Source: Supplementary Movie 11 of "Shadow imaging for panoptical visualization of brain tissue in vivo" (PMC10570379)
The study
The authors label the fluid between cells with a dye that cannot enter them, so that cells in living mouse brain tissue appear as dark shadows, using ordinary confocal, light-sheet and 2-photon microscopes.

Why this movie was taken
It is part of a test of combining light-sheet shadow imaging with fast functional imaging. Mouse organotypic hippocampal slices were injected in CA1 with a virus (AAV) carrying the glutamate sensor SF-iGluSnFR.S72A under the neuronal synapsin promoter, and imaged two weeks later on a lattice light-sheet microscope (488 nm excitation, 100 Hz). The sensor brightens when extracellular glutamate rises. No stimulus is described. The movie is a single panel in one plane, apparently in the oblique light-sheet orientation, showing the sensor and not the Alexa Fluor 568 shadow dye. The colours appear to be an intensity scale (black and blue low, green to yellow and white high); no key is given. The printed clock runs from 0.00 to 14.28 s. Scale bar length is not stated for the movie (5 µm in the related figure).

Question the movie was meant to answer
Does the glutamate sensor signal change over time in this field, and if so where, when and for how long?

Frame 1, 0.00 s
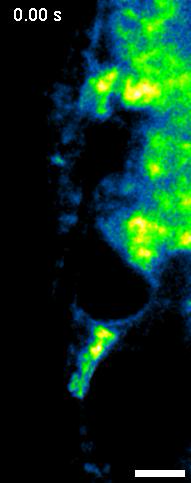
This is CA1 tissue in a cultured hippocampal slice, where neurons carry the glutamate sensor on their outer membrane, facing the narrow fluid-filled space between cells. When an axon terminal releases a vesicle, glutamate floods the synaptic cleft, spills briefly beyond it, and is bound and taken up, mainly by astrocyte transporters. The sensor brightens while glutamate is bound; in other work the S72A variant binds weakly and lets go quickly, so it favours brief, high local peaks over low resting glutamate. With no stimulus described, any rise here would probably reflect spontaneous release, and the recording asks where it occurs and how long it lasts.

At the start, sensor-bearing membrane is dense in a continuous mass that is probably neuropil, tangled dendrites and axons, with several brighter patches. It wraps smooth, rounded dark spaces that lack sensor inside. The study's companion shadow stack appears to show the same cells, a rounded body about 8 to 9 µm across lying almost against a larger one, which supports reading these spaces as cell bodies. A thin labelled rim borders the rounded one, and a short bright strip, perhaps a neurite or packed membrane between cells, lies against it. That stack also shows neuropil on the far side of the cell bodies, so the sparse signal there probably means few sensor-bearing processes or weaker illumination, rather than the slice edge.

The bright patches cannot yet be read as release: more sensor, more membrane within the light sheet or more bound glutamate would look alike. This frame is the baseline, and only a change from it would indicate glutamate signalling.

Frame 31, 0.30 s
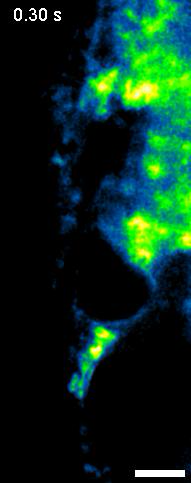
No glutamate release stands out in this first 0.3 s: no site brightens abruptly and then decays. Instead the upper neuropil as a whole dims slowly, by about 5%, while the patch against the rounded dark cell body and the labelled strip stay close to their starting level. A slow change shared by so much tissue is more likely a shift in illumination or focus than glutamate being cleared at synapses.

The persistence of the bright patches helps with the question left open at baseline. In other work, S72A signals in cultured hippocampal neurons fall with a time constant of about 20 ms (PMC10230035). Patches that hold for 0.3 s are therefore probably sites with more sensor, such as tightly packed neuronal membrane or sensor held inside neurites, rather than single release events. Sustained high glutamate could look the same but seems less likely. The terminals may be silent here, or releasing too little or too briefly to detect.

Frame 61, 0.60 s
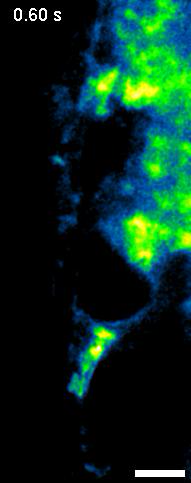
The neuropil still shows no glutamate release between 0.30 and 0.60 s. The slow dimming continues to a low point near 0.55 s, when the upper neuropil, the two patches above the upper dark space and the small round spot beside it are all dimmer together, the neuropil by about a tenth relative to the start. The patch against the rounded dark cell body changes little and the labelled strip holds steady. Release would brighten a site, and clearance would follow a rise, so this shared dip is probably a passing change in illumination or focus rather than a glutamate signal.

Patches that have now lasted 0.6 s add weight to the view that they mark where sensor-bearing membrane is dense. The cell outlines stay put, so a later local rise would be hard to blame on membrane moving sideways. Terminals here may still be releasing single vesicles, since a weak, brief puff diluted among so much resting sensor could be lost in the flicker. What this interval argues against is a large or lasting glutamate rise across the field.

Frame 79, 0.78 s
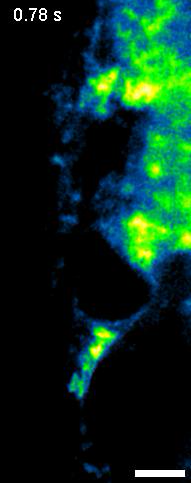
The upper neuropil is recovering from its shared dip, and still no glutamate release stands out. The small round spot beside the upper dark space is modestly brighter from about 0.72 to 0.78 s than at 0.60 s, which alone might suggest local release. The neuropil around it and the patches above the dark space brighten over the same period, by a similar small fraction, so the spot is probably following a return of illumination or focus rather than reporting its own glutamate.

The time course agrees. In other work a synaptic puff makes this kind of sensor jump almost at once and then decay, whereas this rise is gradual and shared. The patch against the rounded dark cell body and the labelled strip, which dipped least, change little now. The spot is most simply a sensor-rich structure, such as a bouton or spine.

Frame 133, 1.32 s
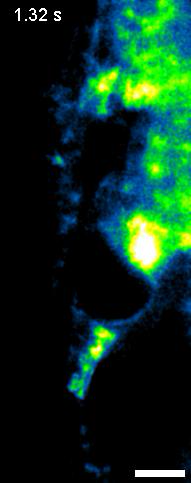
Glutamate has almost certainly been released into the neuropil patch against the rounded dark cell body. The sensor there is still at baseline at 1.29 s and saturates the display at 1.32 s, so the rise took no more than about 0.03 s; its true peak is hidden. A dimmer rise surrounds the core in the same moment, reaching about 4 µm if the bar is 5 µm and including the stretch of labelled rim that touches the patch. More distant neuropil, the labelled strip and the cell outlines hold steady, which argues against a lighting change or tissue movement.

The saturated core is about half the scale bar across, roughly 2.6 µm. In other work on cultured neurons, single-vesicle signals from a related sensor spread with a width of only about 0.25 to 0.45 µm (PMC9206079), so several vesicles, from one terminal or a cluster, probably released together, with glutamate spilling onto nearby sensor-bearing membrane. Some of the dim surround may be blur. Release from an astrocyte cannot be excluded, though so fast an onset favours vesicles from a terminal. This patch's dense sensor would also amplify the signal.

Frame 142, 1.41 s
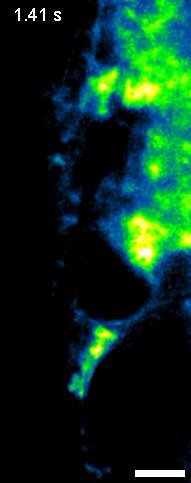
Glutamate is now being cleared from the patch beside the rounded dark cell body. The saturated core loses about two fifths of its area by 1.35 s and is a small remnant at the patch's lower end by 1.41 s. Together with the abrupt rise, this fall over tens of milliseconds, while the cell outlines and labelled strip hold still, strongly supports a release event.

Glutamate is probably diffusing away and binding to astrocyte transporters, while the low-affinity sensor quickly lets go of what it held. The dim surround peaked together with the core and fades with it, so no detectable wave travels outward. The shrinking core need not mean glutamate is retreating to one point: the remnant could be the release site or simply where sensor is densest.

The unsaturated edge of the patch falls with a time constant of about 0.08 s, slower than the roughly 20 ms reported for this sensor in cultured hippocampal neurons, where raising calcium to boost release lengthened it to about 56 ms (PMC10230035). A large glutamate load from several vesicles fits, and abundant sensor can itself buffer glutamate and slow its clearance in models (PMC7255799). Astrocyte release, often slower, looks less likely but is not excluded.

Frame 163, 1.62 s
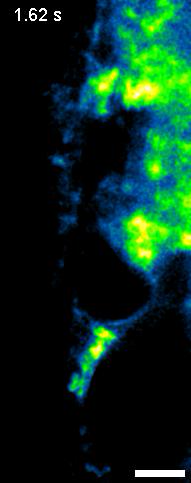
The patch beside the rounded dark cell body has now cleared its released glutamate. The saturated remnant is almost gone by 1.47 s, but the sensor there is still above baseline and keeps fading, reaching it by about 1.6 s. A single exponential fall, with a time constant of about 0.1 s, describes the whole decline, so clearance did not visibly change pace: saturation ended before the response did. Other bright patches and the labelled strip stay steady, so bleaching or a lighting change is unlikely to explain the fading.

The response therefore lasted nearly 0.3 s in all, though it was saturated for only about the first half. Because S72A lets go of glutamate quickly in other work, the later part probably reflects glutamate lingering in the narrow extracellular spaces, or buffered by the abundant sensor itself, more than slow unbinding. A little late release could add to it.

As the signal falls, the patch resolves into upper and lower bright spots joined by a dimmer middle. The lower spot outshone the upper at 1.41 s but now about matches it, so the late excess glutamate probably lay in the lower and middle parts. The spots that remain are probably sensor-dense membrane. No second site responds.

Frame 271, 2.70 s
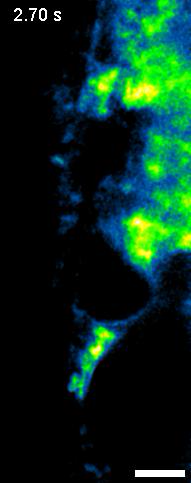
The neuropil is quiet again, with no second glutamate release visible between 1.62 and 2.70 s. The patch beside the rounded dark cell body stays close to baseline, with the same upper and lower bright spots. Glutamate clearance there is therefore essentially complete, and what remains is probably resting signal from sensor-dense membrane rather than trapped glutamate.

At 2.70 s the upper neuropil and the two patches above the upper dark space are dimmer together, as they were near 0.55 s; a dip shared this widely is probably illumination or focus, not glutamate. The labelled strip and cell outlines hold steady.

The release site has not visibly fired again for about a second, so the event looks isolated rather than the start of a sustained train. That suits sparse spontaneous release, though one event cannot give a rate. Sampled every 0.03 s, a response like the first would not have been missed; weak or very brief puffs could have been.

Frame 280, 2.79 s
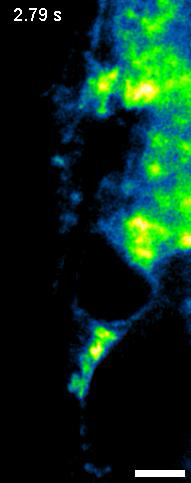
No glutamate release occurs in these 0.09 s. The larger patch above the upper dark space brightens slightly from 2.73 s, core included, but it is climbing back from the dip at 2.70 s. The surrounding upper neuropil recovers over the same moments, and by 2.79 s the patch has only returned to about the level it held before the dip. A shared recovery points to illumination or focus rather than to glutamate at this site.

The rise is small and gradual, unlike the earlier jump from baseline to saturation within about 0.03 s. The patch that responded at 1.32 s stays near baseline and the cell outlines stay put.

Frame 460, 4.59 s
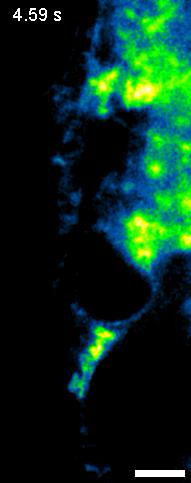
No further glutamate release is evident in the neuropil between 2.79 and 4.59 s. The larger patch above the upper dark space and the neuropil around it dip together once more near 2.94 s and recover, then only waver; such shared swings do not mark release.

The patch that responded at 1.32 s keeps its upper and lower bright spots and has not visibly fired again about 3 s after its release. Its terminals may simply have a low spontaneous release rate, although one event cannot separate that from vesicle depletion or from silence in the parent axon. The small round spot beside the upper dark space also holds its place and nearly its brightness, as expected of a sensor-rich structure such as a bouton or spine rather than of repeated release.

Lasting glutamate build-up is unlikely here. Followed every 0.03 s, no site shows a response even half the size of the first, but small or very brief puffs could be lost in the noise.

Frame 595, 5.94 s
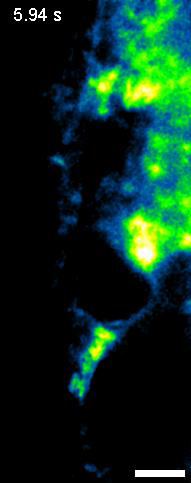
Glutamate has been released a second time into the neuropil patch against the rounded dark cell body, about 4.6 s after the first event. This onset is staged. The sensor climbs gently in the lower part from about 5.85 s, then jumps between 5.91 and 5.94 s to saturate the display there, with the rise reaching up through the middle while the uppermost spot changes little. Other bright patches, the labelled strip and the cell outlines hold steady, so tissue movement or a lighting change is unlikely.

The response is centred within about 0.1 to 0.2 µm of the first, if the bar is 5 µm, so the same terminal or cluster has probably fired again. Any vesicle depletion or silence in the parent axon was therefore temporary. The gentle climb before the jump suggests staggered release: a few vesicles first, then a larger group, or one terminal followed by a neighbour. Glutamate arriving from a site just outside the light sheet, or repeated astrocyte release, remains possible.

At 5.94 s the saturated core is smaller than at 1.32 s, and the rise at the patch's unsaturated edge is about half as large, so less glutamate has probably accumulated so far. Decay at this site would confirm a repeat event.

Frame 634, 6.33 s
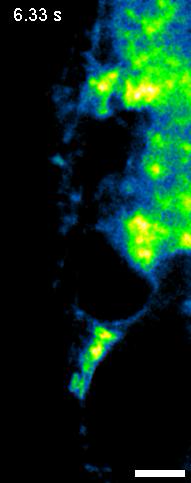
Glutamate release at the patch against the rounded dark cell body continued past 5.94 s and has now been cleared, which supports a second event at the same site. The sensor's saturated core roughly halves at 5.97 s, then grows back by 6.03 s and stays near that size to 6.09 s, before shrinking by 6.15 s and almost vanishing by about 6.24 s. By 6.33 s the patch again shows its upper and lower spots with a dimmer middle, while its neighbours, the labelled strip and the cell outlines hold steady.

The dip and recovery exceed the patch's usual flicker, so at least two pulses of release probably overlap here. The whole response, including its gentle onset, lasts about 0.45 s, against nearly 0.3 s for the first, although its core was less than half as large. Once the last peak has passed, the signal falls with a time constant of about 0.11 to 0.14 s, close to that of the first event. Clearance was therefore not noticeably slower; release was spread over about a quarter of a second. A short burst of spikes, asynchronous vesicle fusion or several neighbouring terminals could do this, and astrocyte release also remains possible.

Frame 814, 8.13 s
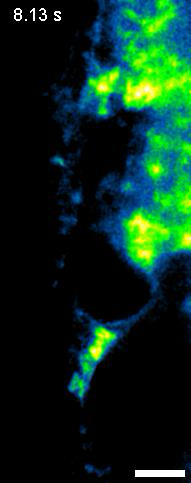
The neuropil is quiet again, with no third glutamate release evident between 6.33 and 8.13 s. The patch against the rounded dark cell body keeps its upper and lower spots and wavers only within its usual flicker. It has settled at about the level that followed the first event, so the second, longer release left no detectable glutamate behind. Uptake and diffusion here probably keep pace with such widely spaced releases.

The dense neuropil shows no bleaching, but a wedge of faint membrane between this patch and the upper dark space has been fading steadily since the start and has lost about a quarter of its displayed signal. Because the brighter neuropil beside it has not faded, the wedge is probably slipping slowly out of the light sheet, or bleaching locally, rather than reporting a fall in glutamate.

The small round spot beside the upper dark space and the labelled strip hold nearly steady, so the activity has not spread to them. A pause of nearly 2 s after the second event fits sparse, intermittent firing at this site rather than a sustained train, but two events are too few to show a rhythm. Small puffs, or ones of only tens of milliseconds, could still be lost in the noise.

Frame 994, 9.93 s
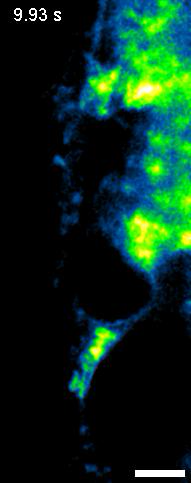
The neuropil shows no clear third glutamate release between 8.13 and 9.93 s. The patch against the rounded dark cell body keeps its level and its upper and lower spots. It has now been quiet for about 3.6 s since its second response cleared, but the first two events were about 4.6 s apart, so this silence does not yet suggest that its terminals are depleted or have stopped firing.

The larger patch above the upper dark space has a slightly brighter core at 9.90 to 9.93 s, while the small round spot and the labelled strip hold nearly steady. The change is only about twice the usual flicker there, so it is more likely noise over dense sensor than release; a further rise and fall would be needed to support release. The upper neuropil also dips briefly as a whole near 9.2 s, like the earlier shared dips. Followed every 0.03 s, no site shows a response approaching the first two, though small or very brief puffs could still be missed.

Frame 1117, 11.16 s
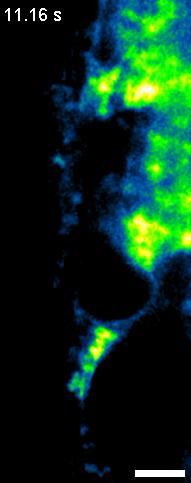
The neuropil stays quiet between 9.93 and 11.16 s, with no third glutamate release. The patch against the rounded dark cell body only flickers, now about 5.2 s after its second event was seen. That exceeds the 4.6 s between the first two, so its terminals show no sign of a regular rhythm. Irregular spontaneous release is the simplest reading. A response like the first, which stayed above baseline for nearly 0.3 s, would have shown at this site; only small or very brief puffs could have been missed.

The brighter core in the larger patch above the upper dark space fades within 0.1 s without building, so it was probably flicker. A tiny point above the small round spot is brighter at 10.95 s, but it swings as much shortly afterwards, so this is noise rather than release. From about then the upper neuropil brightens slightly as a whole, by roughly 4%; a small step shared by so many structures is more likely illumination or focus than glutamate. The round spot itself and the labelled strip hold nearly steady.

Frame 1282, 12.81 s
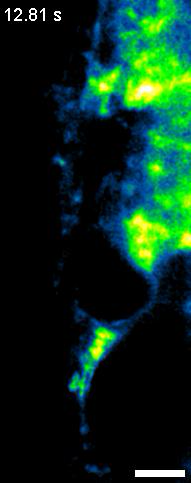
The neuropil shows no clear third glutamate release between 11.16 and 12.81 s. The patch against the rounded dark cell body keeps its upper and lower spots near baseline, now about 6.9 s after its second event was seen. Its lower part creeps up by a few percent over more than a second, far too slowly for release and more like a small change in focus. Two events followed by a longer silence still fit irregular spontaneous firing, and cannot separate low release probability from a quiet parent axon.

The small round spot beside the upper dark space shows no rise; it fades very slightly. The core of the larger patch above only wavers.

The cell outlines stay put and most of the dense neuropil keeps its brightness, so nothing suggests that a large release is being hidden. Slow change is present, though: the faint wedge beside the responding patch has lost more than a third of its displayed signal since the start, and the labelled strip has shifted sideways by under 0.1 µm if the bar is 5 µm. Both fit slow local settling of the tissue relative to the light sheet. Small or very brief puffs could still be missed.

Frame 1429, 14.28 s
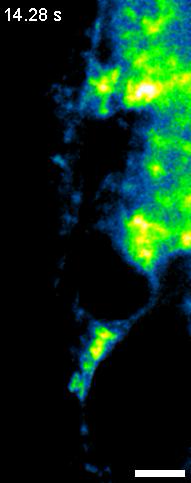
The neuropil ends the recording quiet, with no clear third glutamate release between 12.81 and 14.28 s. The patch against the rounded dark cell body stays near baseline, about 8.3 s after its second event was seen, and the small round spot beside the upper dark space only flickers. The cell outlines and dense neuropil hold steady, so the sensor is still in place to report another large release.

The sensor signal therefore did change, but clearly at only one site: for nearly 0.3 s from about 1.3 s, with an onset within about 0.03 s, and for about 0.45 s from about 5.85 s, with a staged onset. The return to a similar baseline after each suggests that uptake and diffusion kept glutamate local and brief. Repeated multivesicular release from one terminal or a small cluster is the likeliest source, though astrocyte release is not excluded. Whether the long silence reflects low release probability or a quiet axon remains open. No other site gave a response even half the size of the first with its time course, but small puffs, or ones lasting only about 20 ms, could have been missed.

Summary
Neurons in this cultured CA1 tissue carry a glutamate sensor on their outer membrane, so the neuropil brightens where glutamate is released and dims as it is cleared. Steady bright patches are probably membrane rich in sensor. One patch, against a rounded dark cell body, clearly responded twice. It was at baseline at 1.29 s, saturated the display at 1.32 s, then fell with a time constant of about 0.1 s to reach baseline by about 1.6 s. It climbed gently from about 5.85 s, jumped to saturation mainly in its lower part at 5.94 s, dipped, peaked again at 6.03 to 6.09 s, and cleared by about 6.3 s. A dimmer rise reached about 4 µm around the core (if the bar is 5 µm) at the same moment, without a travelling wave; more distant neuropil did not follow. The abrupt rises, with cell outlines steady, point to release rather than movement. Several vesicles from one terminal or a small cluster are the likeliest source, with diffusion and, as known from other work, astrocyte transporters ending each signal. The patch was otherwise quiet to 14.28 s, without visible glutamate build-up. Elsewhere there were only flicker, brief dips shared by the upper neuropil that probably reflect illumination or focus, and a slow fading of one faint wedge of membrane.

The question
Yes, the sensor signal changes, clearly at one site: the neuropil patch against the rounded dark cell body. The first response rose within about 0.03 s and lasted nearly 0.3 s (baseline 1.29 s, saturated 1.32 s, baseline by about 1.6 s). The second lasted about 0.45 s (rising from about 5.85 s, saturated core 5.94 to about 6.1 s, near baseline by about 6.3 s). At 0.00, 2.79, 8.13 and 14.28 s the patch is near baseline.

The movie answers where, when and for how long, within samples 0.03 s apart. Saturation hides the true peaks. A response half the size of the first with its time course would almost always have been seen elsewhere, but smaller puffs, or ones of about 20 ms, could be missed. It does not identify the releasing cell.

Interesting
1. The second response outlasted the first with a smaller core, and it rose in steps: a gentle climb, a jump, a dip and a second peak. Both events then decayed at about the same rate, so spread-out release, not slower clearance, probably made it longer. Confidence is moderate that release was spread over about a quarter of a second, low for whether this was a spike burst, asynchronous fusion or neighbouring terminals. Unsaturated traces at the full 100 Hz, with tetrodotoxin to block spikes, would test this.

2. Both events were centred on the same place within about 0.1 to 0.2 µm, suggesting one terminal or cluster fired repeatedly where the neuropil narrows between two cell bodies. In other work on cultured cortical neurons, single boutons release spontaneously without spikes only about 0.016 times per second (PMC9206079), so two large events in 14 s may be spike-driven. Pyramidal somata usually receive few excitatory synapses, so the target might be an interneuron or a nearby dendrite. Confidence is high for a shared site, low for the driver and target. Presynaptic calcium imaging, an astrocyte calcium indicator and later electron microscopy could identify the source and target.

3. Glutamate stayed local: the stretch of labelled rim touching the patch brightened, but the rest of the rim and distant patches did not visibly do so. The decay of roughly 0.1 s is still slower than the 20 ms reported for this sensor in cultured hippocampal neurons (PMC10230035). A large load may have slowed clearance, or the abundant sensor may itself have buffered glutamate, as in models (PMC7255799). Confidence is moderate for confinement, low for the cause of the slow decay. Blocking transporters with TBOA, a higher-affinity sensor and slices with lower sensor expression would separate these.

